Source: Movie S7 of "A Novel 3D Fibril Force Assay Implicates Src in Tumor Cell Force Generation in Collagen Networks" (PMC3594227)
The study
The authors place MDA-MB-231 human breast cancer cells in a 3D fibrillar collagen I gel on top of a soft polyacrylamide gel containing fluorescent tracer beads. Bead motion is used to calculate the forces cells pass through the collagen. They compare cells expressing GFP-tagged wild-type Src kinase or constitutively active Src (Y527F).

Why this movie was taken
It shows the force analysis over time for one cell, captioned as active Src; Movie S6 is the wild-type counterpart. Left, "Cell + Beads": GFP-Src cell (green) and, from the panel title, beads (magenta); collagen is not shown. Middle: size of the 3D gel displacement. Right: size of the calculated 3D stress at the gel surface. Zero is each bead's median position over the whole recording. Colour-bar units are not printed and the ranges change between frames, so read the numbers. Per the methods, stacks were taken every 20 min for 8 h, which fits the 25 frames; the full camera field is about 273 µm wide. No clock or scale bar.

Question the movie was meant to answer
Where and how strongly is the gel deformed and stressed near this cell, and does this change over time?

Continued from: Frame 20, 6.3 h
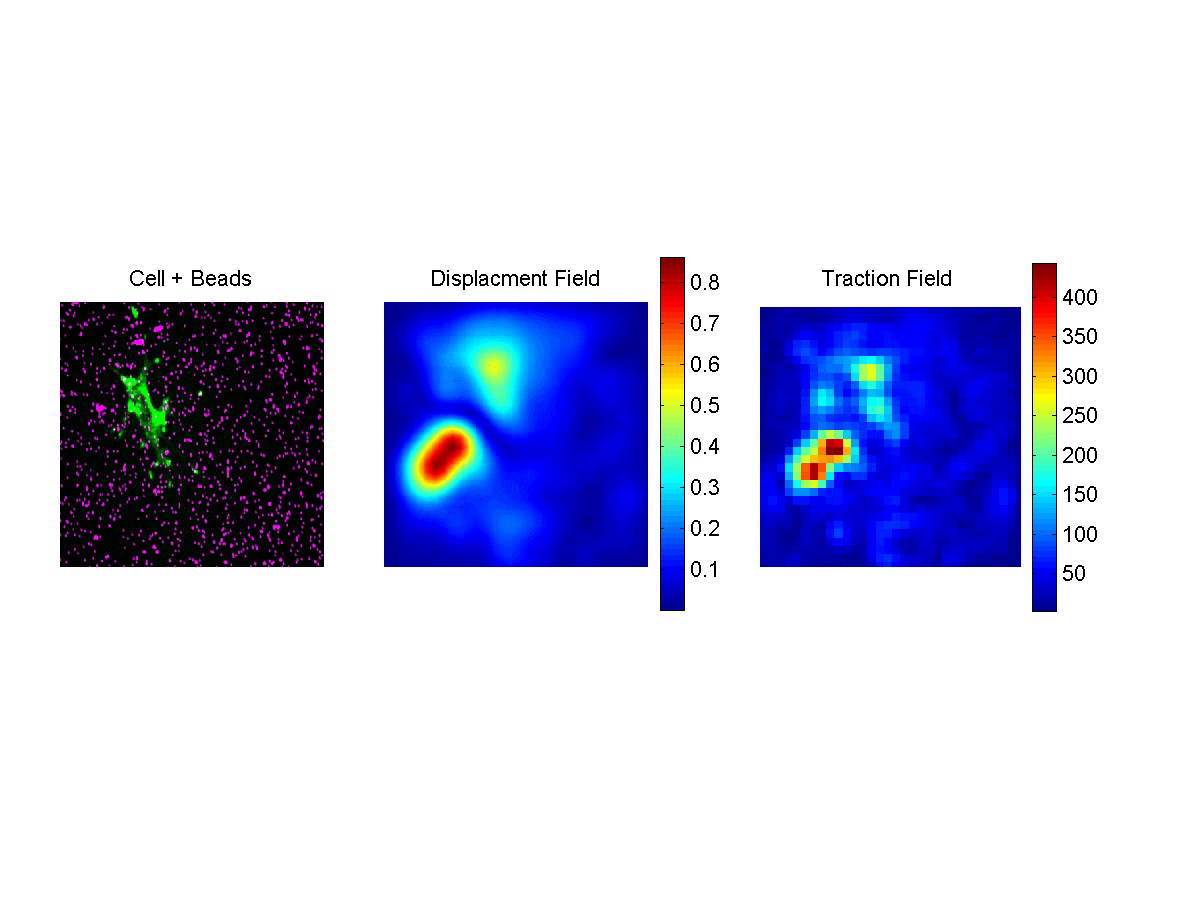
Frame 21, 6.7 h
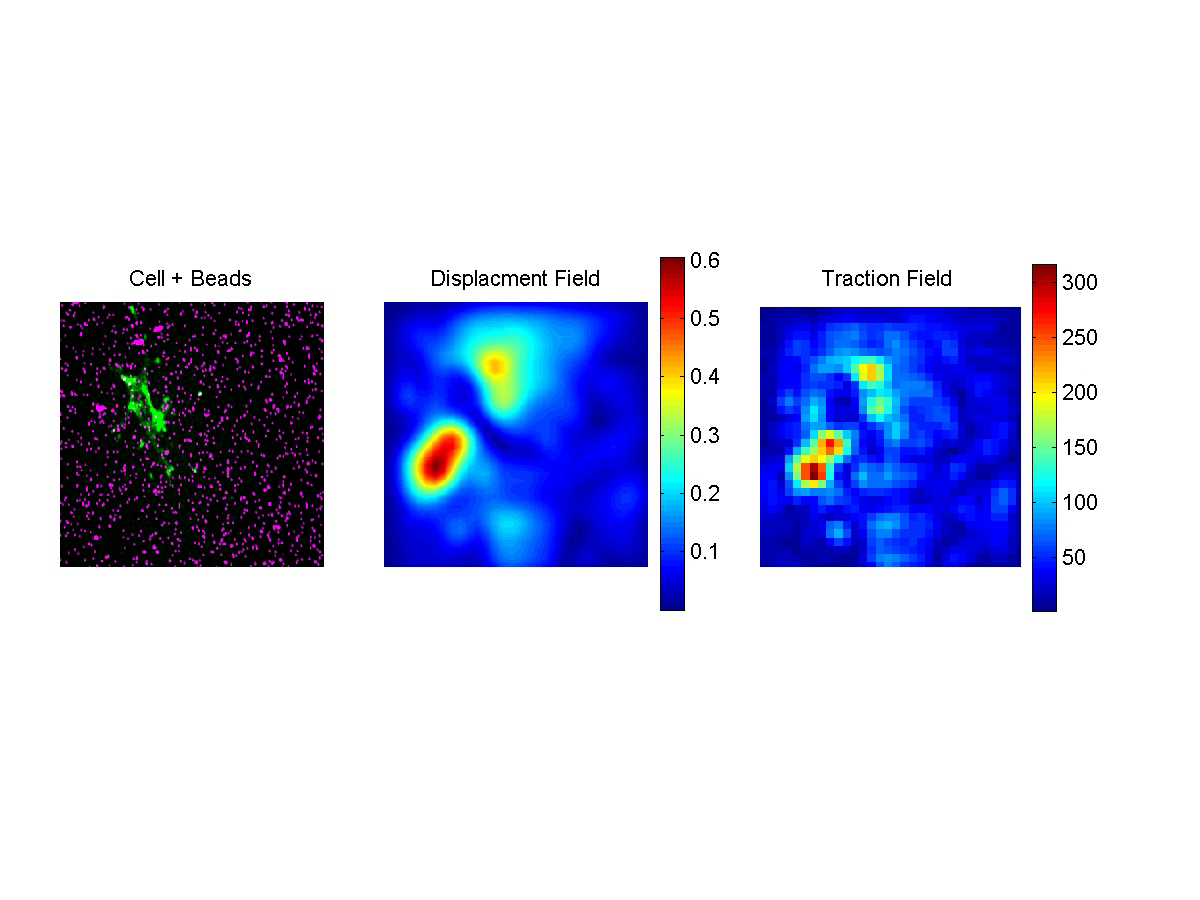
The cell is letting go of its rear grip faster now, and the build-up on the opposite upper flank has stopped. Rear displacement falls from about 0.86 to 0.60 and peak stress from about 440 to 315 in one 20 min step, a drop almost as large as over the previous hour. The inner focus beside the cell loses most, to roughly 270, so the outer one, where no GFP is visible, now dominates.

Probably adhesions near the rear are weakening or actomyosin is relaxing, while collagen farther out recoils more slowly or is partly remodelled. The beads of the pair move back outward from the body, which is release, though they remain inward of their median. The upper foci look prominent only because the scale shrank; they ease to about 210 and 160. Falling load on both flanks fits a general loss of tension better than a transfer across the cell.

The body keeps its shape, and its lower process lengthens a little more instead of retracting, so unloading needs no withdrawal of the rear. The far lower patch reads near 0.2, but its beads now lie outward of their median, so it marks relaxed gel and not remaining pull.

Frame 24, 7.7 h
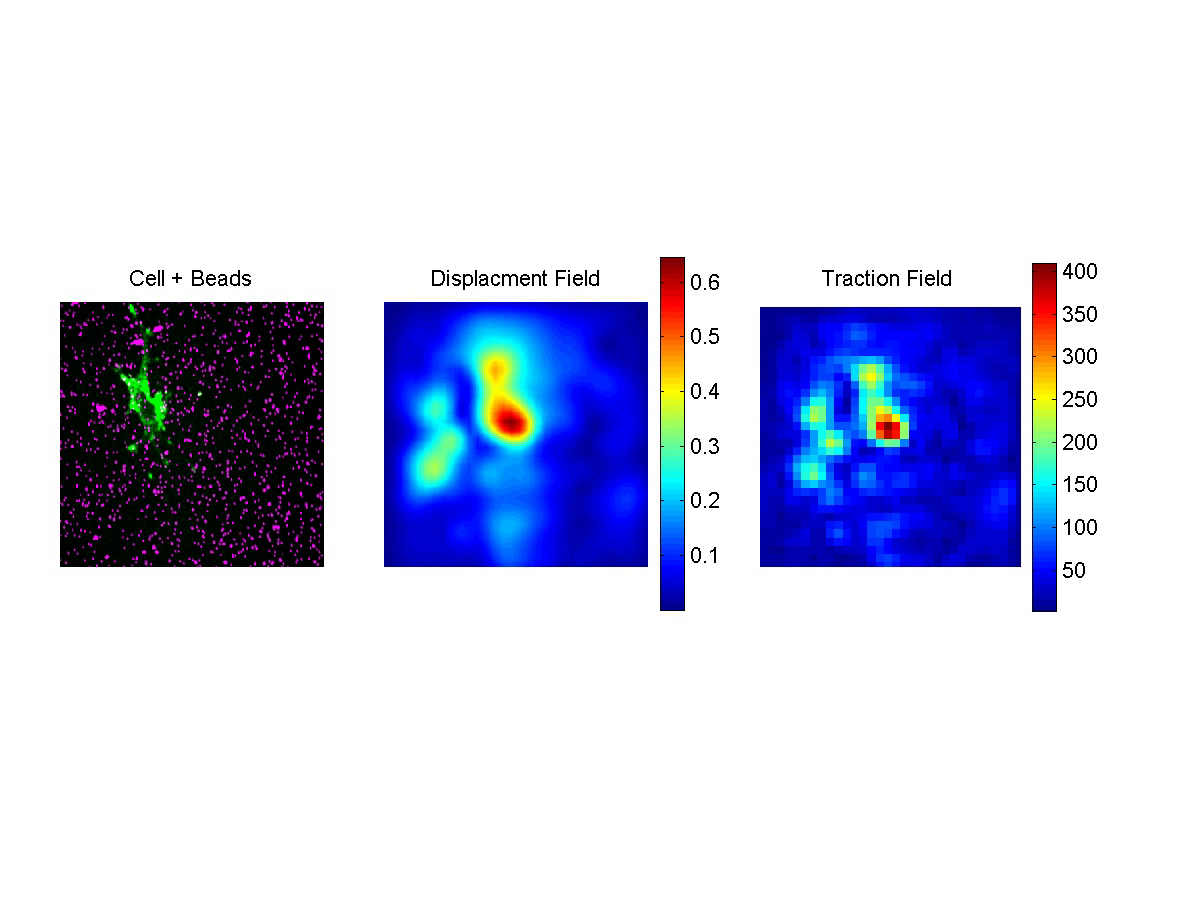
The cell now shifts its main load across the body, from the rear grip to the opposite flank, correcting my 6.7 h reading of a general loss of tension. The rear pair stays near 300 through 7.0 h and at 7.3 h reads about 290 and 240, with the inner focus again the stronger, then falls to about 200–230. In that same 20 min step, one focus beside the rear half of the body jumps to about 405 and 0.64. It lies rearward of the upper foci, the higher of which also strengthens, to about 260. The rise at 7.0 h is accompanied by a field-wide increase, so drift may inflate it.

The beads separate pull from release. At the new focus they move sideways toward the body, so this is real traction and not recoil. At the old rear pair they have lost their upward shift toward the body, so that grip has let go. Higher on the pair's flank, a third site reaches about 220 with beads drawn inward, so the cell has begun to squeeze across its short axis.

The lower process, longest at 7.0 h, fades to a faint stalk and fragments by 7.3 h, before the switch, while the leading process re-forms and the body looks more compact. Losing that lower anchorage probably lets actomyosin load other collagen attachments, as around 3.3 h.

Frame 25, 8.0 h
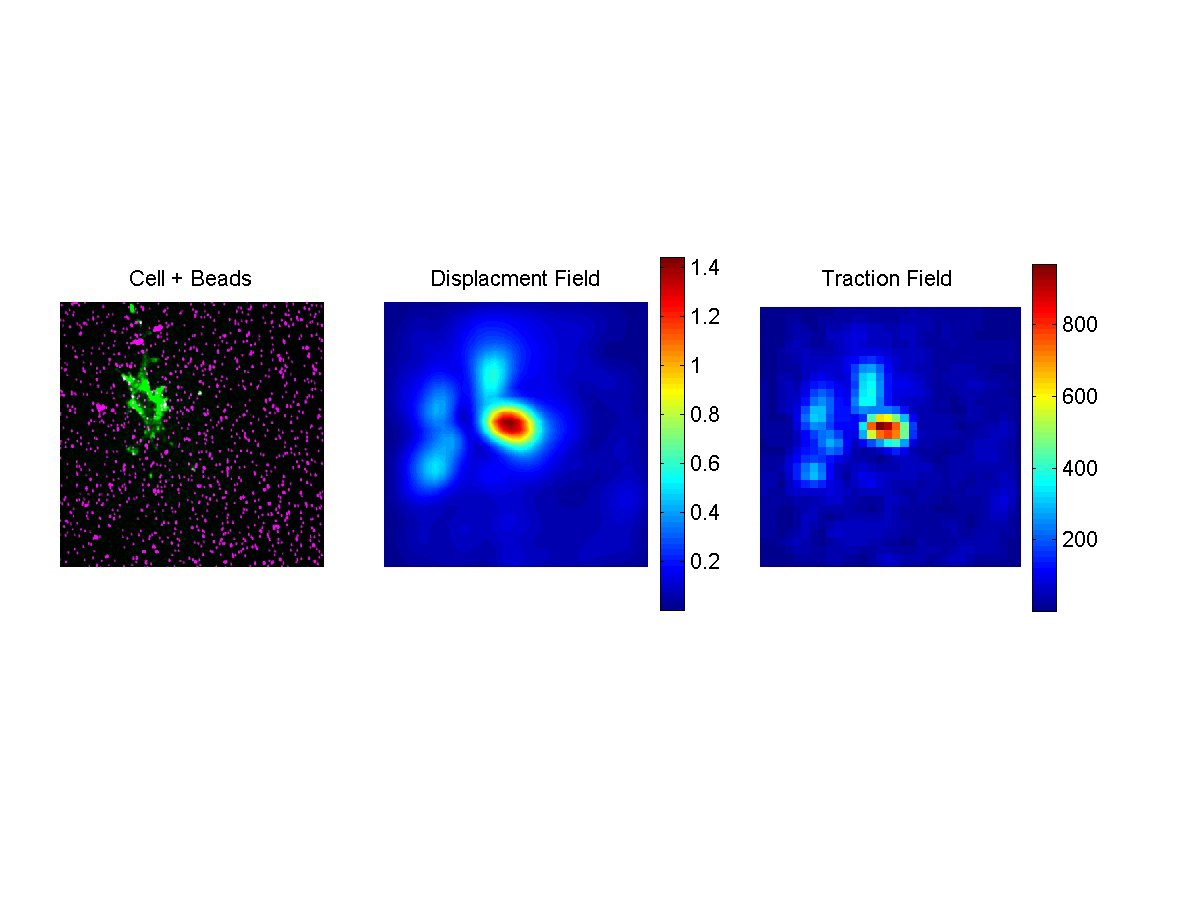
The cell ends the recording with its strongest local load, tightening the grip beside its rear half. That focus more than doubles in one 20 min step, to about 1.4 displacement and over 950 stress, above the earlier rear peak. It stays in place and broadens slightly toward the body, and its beads move about 1.5 µm toward the cell, so the same presumed collagen attachment is probably pulled harder.

The upper focus also rises, to about 370, and the opposite-flank sites climb to roughly 280–310 though the expanded scale makes them look weaker. At the highest of those the beads are drawn about 0.6 µm inward, toward those arriving from the other side. Broader actomyosin contraction, squeezing the cell across its short axis and loading the two flanks unequally, therefore fits better than a simple transfer. The old rear pair is different: its beads are shifted sideways without a clear pull toward the body, so that grip is not simply restored. The far field stays low, so drift is an unlikely cause.

The body remains compact without an obvious new protrusion, so again force changes far more than shape. Detachment with recoil would push beads outward at the main focus, which is not seen, though this is one final time point. Overall, this cell's load shifts among a few sites, some changing within 20 min and others persisting for hours.

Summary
A breast cancer cell grips collagen through integrins; actomyosin pulls, and the fibres pass tension into the bead-filled gel. Here an active-Src cell redistributes its load repeatedly while its body stays in nearly the same place. At 0.0 h, two patches lie beyond its ends, with stress just above 200 and beads drawn toward the cell. The leading process extends to about 2.0 h, while load moves between front and rear and reaches its lowest peak, about 130, at 3.0 h. A focus near 400 then appears beside the upper flank at 3.3 h. At 4.0 h a thin lower process shortens by about 20 µm as a pair of foci builds beside the rear; the pair peaks near 670 at 5.0 h and eases by 7.7 h. Load then rises on the opposite flank and exceeds 950 at 8.0 h, with beads on both flanks drawn inward and no obvious new protrusion. So the cell first pulls along its length and finally squeezes across its width. Probably a few adhesions are loaded and released in turn, some within 20 min and others over hours. Adhesions, myosin and collagen are unseen here.

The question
The movie answers partly. Departures from the median gel position are concentrated in a few small foci near the cell, and they change strongly: two patches at 0.0 h, a weak state at 3.0 h (0.24, 130), a rear pair at 4.3 h (0.94, 550) that is weaker at 6.7 h (0.6, 315), and one dominant flank focus at 8.0 h (about 1.4, over 950). The maps lack direction, but the beads supply it in plane: at all the strong foci they move toward the cell, so these are pulls and not recoil. The far lower patch reverses, from inward in the first hours to slightly outward after about 4.7 h, so its later signal marks release. Absolute force remains unknown, because the reference is a median and a steady pull is hidden. Weak foci and vertical motion stay ambiguous. The wild-type cell of Movie S6 also swings, between peaks of about 135 and 520 and often within one step, so rapid switching is not special to active Src. One cell of each kind cannot show what the mutation changes.

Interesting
1. The outer rear focus, with no visible GFP, dominates at 6.7 h, after the inner one weakens. It first appeared near the place a thin process had just retracted from. The process may have left a grip on collagen, or collagen may carry or retain load away from the cell. The focus is clear, the cause only moderately likely; a dim process could contribute. Image collagen and membrane together at high resolution, then cut the connecting fibres.

2. Load returns near earlier sites on the upper flank (3.3–3.7 h, again from 6.0 h), with beads moving the same way each time, and peaks rise severalfold with little change in the body. The cell may reuse attachments while its contractility varies. I am moderately sure of the reuse, less of the cause. Image paxillin and myosin with displacement vectors, and finish by relaxing the cell to obtain a true zero.

3. Small GFP spots mark the ends of thin processes. Several are joined to the body by faint stalks (the leading tip, the lower tips at 3.0 h), while others stay put after the stalk disappears and may be membrane left on collagen. For these I am unsure whether a thin link remains. A bright membrane marker, finer z-stacks and photobleaching of a spot would show whether it still connects to the cell.

